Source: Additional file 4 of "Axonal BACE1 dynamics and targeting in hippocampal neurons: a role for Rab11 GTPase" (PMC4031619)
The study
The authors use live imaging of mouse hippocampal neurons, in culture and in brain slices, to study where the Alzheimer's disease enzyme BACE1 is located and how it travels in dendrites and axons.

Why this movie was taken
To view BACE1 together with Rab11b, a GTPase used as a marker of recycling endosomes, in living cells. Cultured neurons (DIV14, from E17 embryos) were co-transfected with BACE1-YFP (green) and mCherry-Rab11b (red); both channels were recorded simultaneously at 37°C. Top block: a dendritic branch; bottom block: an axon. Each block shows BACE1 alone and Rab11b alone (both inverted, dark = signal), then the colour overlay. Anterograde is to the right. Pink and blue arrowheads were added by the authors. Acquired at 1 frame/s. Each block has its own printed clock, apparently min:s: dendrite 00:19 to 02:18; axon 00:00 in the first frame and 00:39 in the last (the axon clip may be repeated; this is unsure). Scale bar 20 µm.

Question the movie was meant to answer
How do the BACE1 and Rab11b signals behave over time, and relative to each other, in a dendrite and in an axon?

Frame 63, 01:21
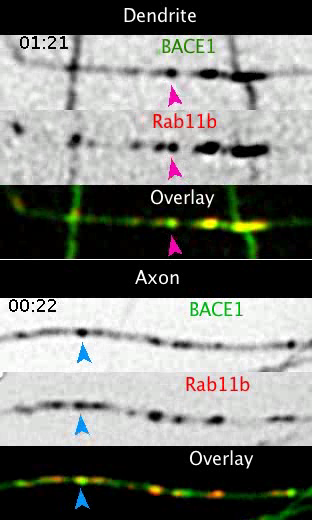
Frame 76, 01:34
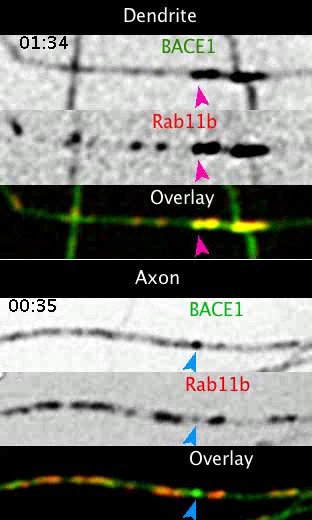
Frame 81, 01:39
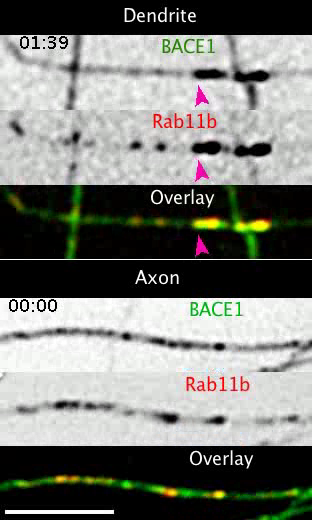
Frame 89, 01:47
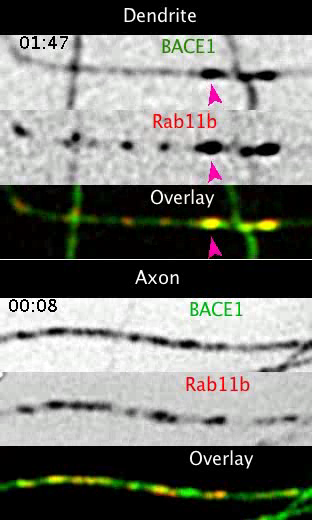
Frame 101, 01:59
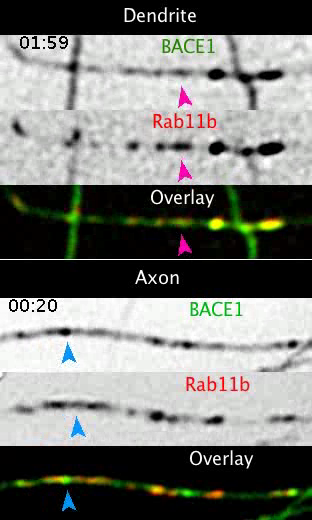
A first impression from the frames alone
The same lobe exit releases a BACE1-rich carrier that returns, then Rab11b carriers with little BACE1 that run on. Seen: the small endosome that leaves the lobe by 01:14 is relatively rich in BACE1. It makes a round trip and rejoins by about 01:34–01:43. The extension at the same edge from about 01:54 is Rab11b-weighted, and Rab11b membrane poor in BACE1 runs away at 02:04–02:14 while bright BACE1 stays in the lobe. Inference: the returning carrier could hand BACE1 to the lobe and recycling membrane could then leave without it, or BACE1 content could affect whether a carrier escapes. Alternatives: unrelated carriers, or BACE1 diluted over an elongated shape. One sequence, overexpressed proteins and saturated lobes keep this a lead.

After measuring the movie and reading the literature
One endosome sheds two carriers with unequal BACE1
In one dendrite, a large endosome sent out a carrier rich in the enzyme BACE1 that came back (1 of 1), and about 25 seconds later lost a smaller carrier with about three times less BACE1 relative to Rab11b that sped away (1 of 1); this is too few to show that BACE1 content decides a carrier's fate.

The tests that would settle this claim, comparing BACE1 content with fate across many departing carriers and following marked BACE1 into the lobe, cannot be run on this movie. What remains is one returning and one escaping carrier from one endosome in one dendrite.

Those two did differ. The first crept about 5 um from the swollen endosome between frames 52 and 70, turned, and rejoined by frames 74-76. The second formed from a stretch that left the same edge at frame 101 and ran toward the cell body at about 2.4 um/s. Integrated over clean shaft, BACE1/Rab11b was 1.54 for the returner and 0.48 for the runaway; a second background method gave 1.39 and 0.42. Clipping and bleed-through would shrink this contrast, not create it.

Several measurements cut against the stronger reading. The runaway still carries BACE1, 4.3 standard deviations above background. Stationary Rab11b puncta average 0.54 and 0.69, so the runaway is close to ordinary and the returner is the unusual one. The extension itself is barely measurable beside the saturated lobe. A third carrier, travelling away from the cell body, has 0.74. The runaway meets that carrier at a neurite crossing, where their identities cannot be followed with certainty. In the axon block a BACE1-bright carrier with weak Rab11b runs some 40 um, so high BACE1 does not by itself hold a carrier back there. In favour of retention, a brief earlier excursion at frames 37-38 was also BACE1-rich, at about 1.7, and also returned; it overlaps the lobe and may be the same membrane, so it is not a second case.

Ordinary variation between carriers is my best explanation. Sorting at the exit remains possible. Handover of BACE1 to the lobe is untested.

The source paper reports both events. The movie legend calls each a carrier with both proteins. On a second, closer look, the right edge of the dendrite kymograph in Figure 5C appears to be this recording: it shows the excursion, the round trip and the crossing carriers, with the runaway clear in Rab11b and faint in BACE1, yet drawn as a yellow co-transport track. My first version missed this match. Kiss-and-run of Rab11 vesicles with cargo exchange is known in other cells. What is left as new is a threefold ratio difference between two carriers, seen once: a reason to measure ratio against fate in raw data.

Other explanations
1. Sorting at the exit, BACE1 retained while Rab11b membrane leaves (about 20%). FOR: 3-fold contrast; at f102 the piece back at x~190-197 looks greener on its leading side; f37 excursion BACE1-rich and returning. AGAINST: one escape event, lobe saturated and wandering, extension photometry weak, fresh regrowth possible.
2. The returner hands BACE1 to the lobe and then Rab11b membrane leaves without it (about 3%). FOR: order only. AGAINST: nothing measures transfer; the lobe is clipped.
3. Artefact of display, clipping, bleed-through or blur explains the whole contrast (about 5%). AGAINST: clipping lowers the returner's ratio; R/G on the green-only neurites is about 0.2-0.35, and removing that much as bleed-through would widen the contrast; puncta do not shift 3-fold; channels simultaneous; two background methods agree. FOR: compressed 8-bit data and thresholded overlay, so absolute ratios mean nothing.
4. Runaway unrelated to the lobe, arising at the x~163 punctum (about 10%, overlaps with the best explanation). AGAINST: f101 stretch, Fig 5C track from the right edge, punctum keeps its Rab11b.

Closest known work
PMC4031619 (source, opened): nearest. Same recording, same two carriers, shown in Fig 5C and the movie legend as BACE1/Rab11b co-transport. Left as new: only the 3-fold BACE1/Rab11b difference between the two, n = 1 each.
PMC9359993 (opened, passages): FERARI kiss-and-run of Rab11 vesicles on SNX1 sorting endosomes in HeLa and C. elegans, with cargo flow into Rab11 structures and cargo amount affecting contact time. Same kind: cargo content and Rab11 carrier behaviour linked. Differs: other cells, no BACE1, many events.
PMC9576659 (opened, passages): NCAM2 fragment promotes BACE1 targeting to Rab11 endosomes; no carrier-by-carrier live ratios in the passages read.
PMC3847064 (opened, abstract): BACE1 in dynamic recycling endosomes in dendrites and axons; no ratios.
PMC6837583 (not opened; search opening only): neurexin sorting in dendritic Rab11 endosomes.

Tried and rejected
Inverted panels for ratios: both objects reach 255, so the overlay was used. Mass balance at f101-102: lobe wander too large. f37 excursion as a second returner: contaminated by the saturated lobe, possibly the same membrane. Axon counter-test: uneven Rab11b background, qualitative only. A mirrored match to Fig 5C was considered and dropped; the unmirrored right edge fits. First call failed on a missing module.

